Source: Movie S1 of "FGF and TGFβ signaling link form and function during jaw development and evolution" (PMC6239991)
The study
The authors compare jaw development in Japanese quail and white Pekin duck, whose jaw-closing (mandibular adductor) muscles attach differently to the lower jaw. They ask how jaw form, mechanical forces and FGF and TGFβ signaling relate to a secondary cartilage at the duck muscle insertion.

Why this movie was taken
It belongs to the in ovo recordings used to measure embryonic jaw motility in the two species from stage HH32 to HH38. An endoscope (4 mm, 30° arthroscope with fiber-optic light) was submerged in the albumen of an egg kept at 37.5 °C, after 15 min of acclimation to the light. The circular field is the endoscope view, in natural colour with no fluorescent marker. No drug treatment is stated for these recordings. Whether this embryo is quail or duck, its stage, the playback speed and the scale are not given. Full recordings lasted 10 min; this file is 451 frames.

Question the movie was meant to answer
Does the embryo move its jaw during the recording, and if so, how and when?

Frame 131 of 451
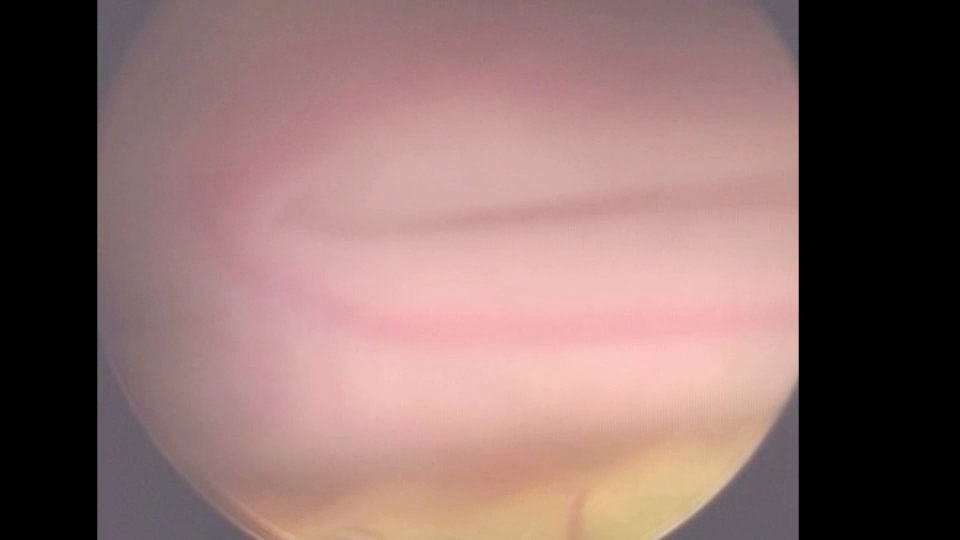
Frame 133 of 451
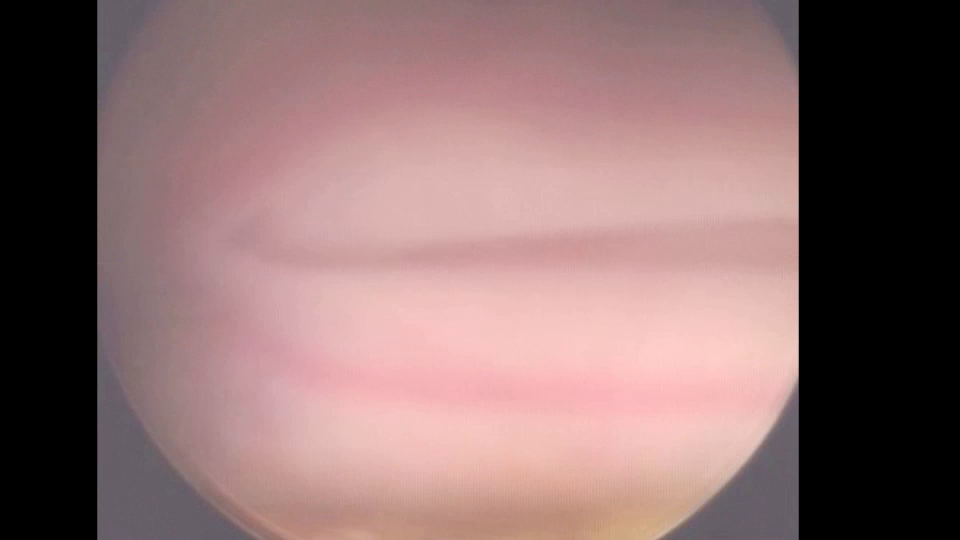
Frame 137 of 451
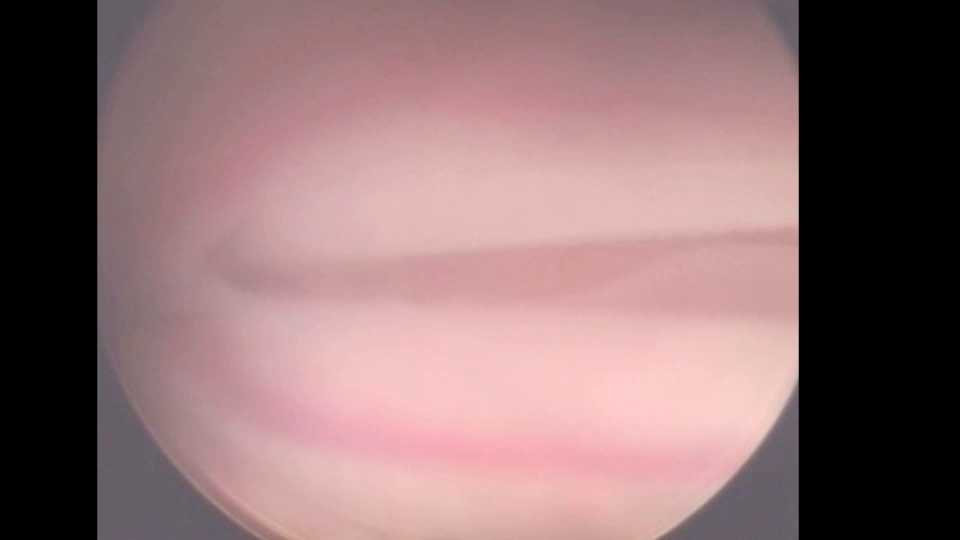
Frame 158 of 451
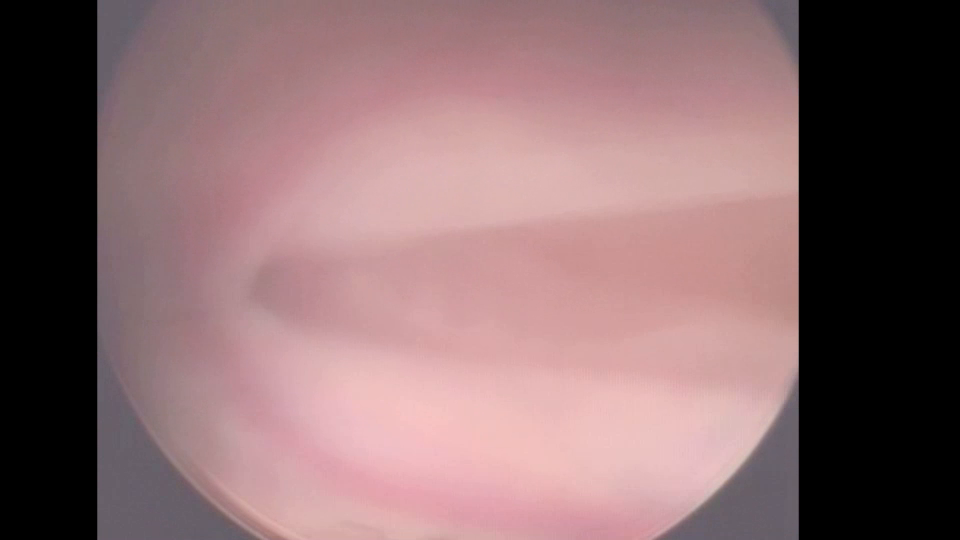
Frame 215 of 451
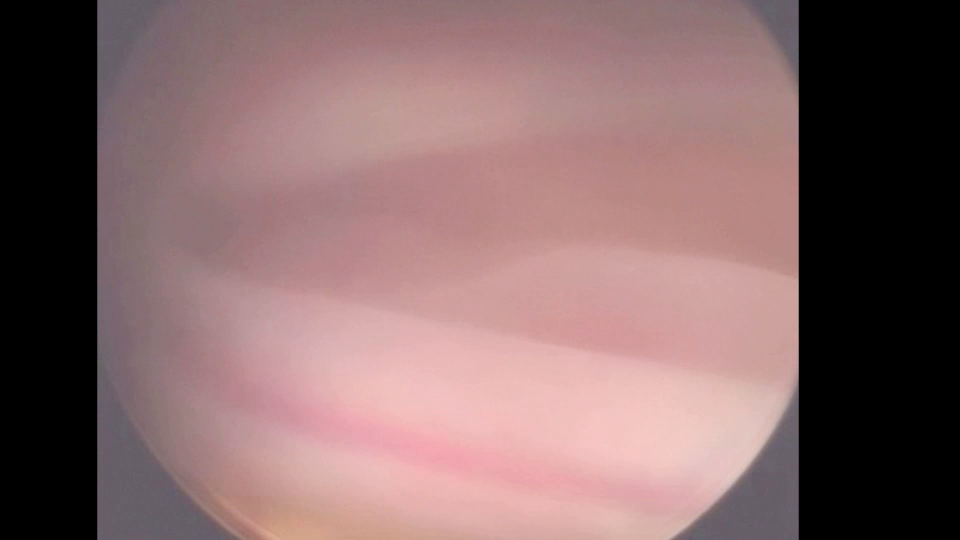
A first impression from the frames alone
The wide gape is built by a ratchet-like series of openings and partial reclosures. Seen in the frame-by-frame notes: the lower jaw opens, springs partly back and opens further, with reclosures near 141, 149, 163, 169 and 176, most six to eight frames apart, often with the upper edge nearly still. The sheets confirm the net growth of gape from 137 to 181. Inference: a fast rhythm rides on a sustained opening drive. If the adductor causes the reclosures, it is pulling while being lengthened, so its insertion would receive pulsed tension during opening as well as closing. Depressor pulses with elastic recoil would look the same. Few cycles limit confidence in the regularity.

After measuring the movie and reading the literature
One wide beak opening came in repeated steps
In one wide gape, a bird embryo (probably duck) opened its beak in repeated pulses with partial reclosures roughly seven video frames apart, but a second, smaller opening in the same movie was smooth.

Two results limit this finding. In the same movie a second, smaller opening (358-386) is smooth, with 0-1 reversing steps of 28, so stepped opening was measured in 1 of 2 openings. And the tests needed to name the muscle, electromyograms and recoil in a paralysed embryo, cannot be run on film.

What is seen is clear in the one wide gape. The embryo, probably the duck of Fig. 2C-D in mirror image, opens from 47 to 198 pixels over about 50 frames. The opening is interrupted by eight reclosures, at 141, 149, 155, 163, 169, 176, 183 and 189. Five of eight are at least 10 pixels deep, the largest taking back 35% of the gape; the others are marginal. The reader's five frames are all among them.

The movement belongs mainly to the lower jaw. Fast gape changes follow the lower edge (r=0.81), not the upper (r=-0.22), although the upper edge is nearly still only after frame 157. The rim is fixed, no frames are repeated, and block matching gives the same cycles except the last.

Regularity is weaker than the reversals. All eight troughs are 6-8 frames apart, more even than random-velocity surrogates (p=0.007). But the five clear ones are 8, 14, 6 and 7 apart, the spectral test was negative, and evenness failed in 3 of 18 opening-window settings and in all 12 that included plateau or closing. I put a true rhythm at about 0.6.

The main closing, 219-247, goes back only 1 pixel in 139, while the opening goes back 129 against 280. Reclosures also shrink as the gape fills. Opener pulses with recoil, fusing into a hold, could do this; so could alternating opener and closer pulses. Pulsed tension in the adductor is therefore untested. 'Ratchet' is too strong, since no locking is seen, only net gain.

Heartbeat is unlikely: the excursions are large and quiet windows lack a comparable peak, although a weak one appears in 365-425. In the other movie a similar-period ripple moves both jaws together (r=0.94), and its opening could not be tracked. The finding is not replicated.

The paper scores active time only. Its Fig. 2, Fig. 3, supplement and primer table hold no within-gape time course. A review mentions cyclic embryonic jaw movement, and burst episodes are known in chick hindbrain. What remains new is one stepped gape in one embryo: real, modest, and of interest mainly as a reason to analyse the full recordings.

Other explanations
1) Irregular twitches rather than a rhythm (0.25, overlapping with the explanation above). For: spectral test negative; regularity lost in 3 of 18 settings and both longer windows; evenness needs the 4 px dip; one bout. Against: interval and comb tests.

2) Head motion or out-of-plane rotation (0.07). For: both edges move in 139-150. Against: from 157 the upper edge is nearly still while the lower swings about 20-30 px in its largest cycles.

3) Heartbeat (0.06). For: 7 frames would be about 4.4 Hz if the file were 30 fps real time, near late avian embryonic heart rates (established knowledge; playback speed not given); movie 2 has a 6.6-frame whole-head ripple; a small peak near 7 frames appears in 365-425 in the mean spectrum. Against: no comparable peak in 34-77 or 105-130; reclosure of up to 35% of gape is too large; absent in the smooth opening.

4) Camera shake or video processing (0.02). Against: fixed rim, no repeated frames.

5) Stretch-reflex oscillation of the closer: not separable here.

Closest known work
Nearest opened: PMC6239991 (source): same recordings and jaw gaping, scored as active time. Left as new: the stepped opening within one gape.

PMC6691539 (review, opened): embryonic depolarizations mature into 'cyclic, stereotyped movements of the head, jaws, trunk, and limbs'. Same general idea; no jaw kinematics in the passages read.

PMC4981603 (opened): chick hindbrain activity comes in episodes of several bursts, with shorter intervals within an episode as development proceeds. Similar burst structure; isolated tissue, younger, no jaw motion.

PMC9391037 (opened): marmoset fetal orofacial movement timing by ultrasound; opening amplitude not analysed.

PMC3503956 and PMC6922391 (not opened, abstract openings only): fetal yawn and mouth-opening timing.

Duck bill-clapping and classical motility papers are memory leads; the search returned nothing relevant.

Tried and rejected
Spectral concentration: not significant for gape, lower edge or angle.

Robustness of interval evenness: fails in 3 of 18 opening-window settings and all 12 long-window settings.

Second opening in the main movie: a first tracker capped at 59 px and jumped at x=700; retraced, it is smooth.

Movie 2 opening: tracker jumped, result discarded.

Lower-jaw vessel motion and field redness as a pulse clock: no usable peak. Yolk-sac vessel edge in movie 2 bobs at 142, 148, 155, 161, but the whole head bobs too, so playback speed stays unknown.

Phase match of closing bursts to the opening pulses (0.28, 0.18, 0.38; three events): suggestive only, not used. Other-window feature tracks: unreliable.

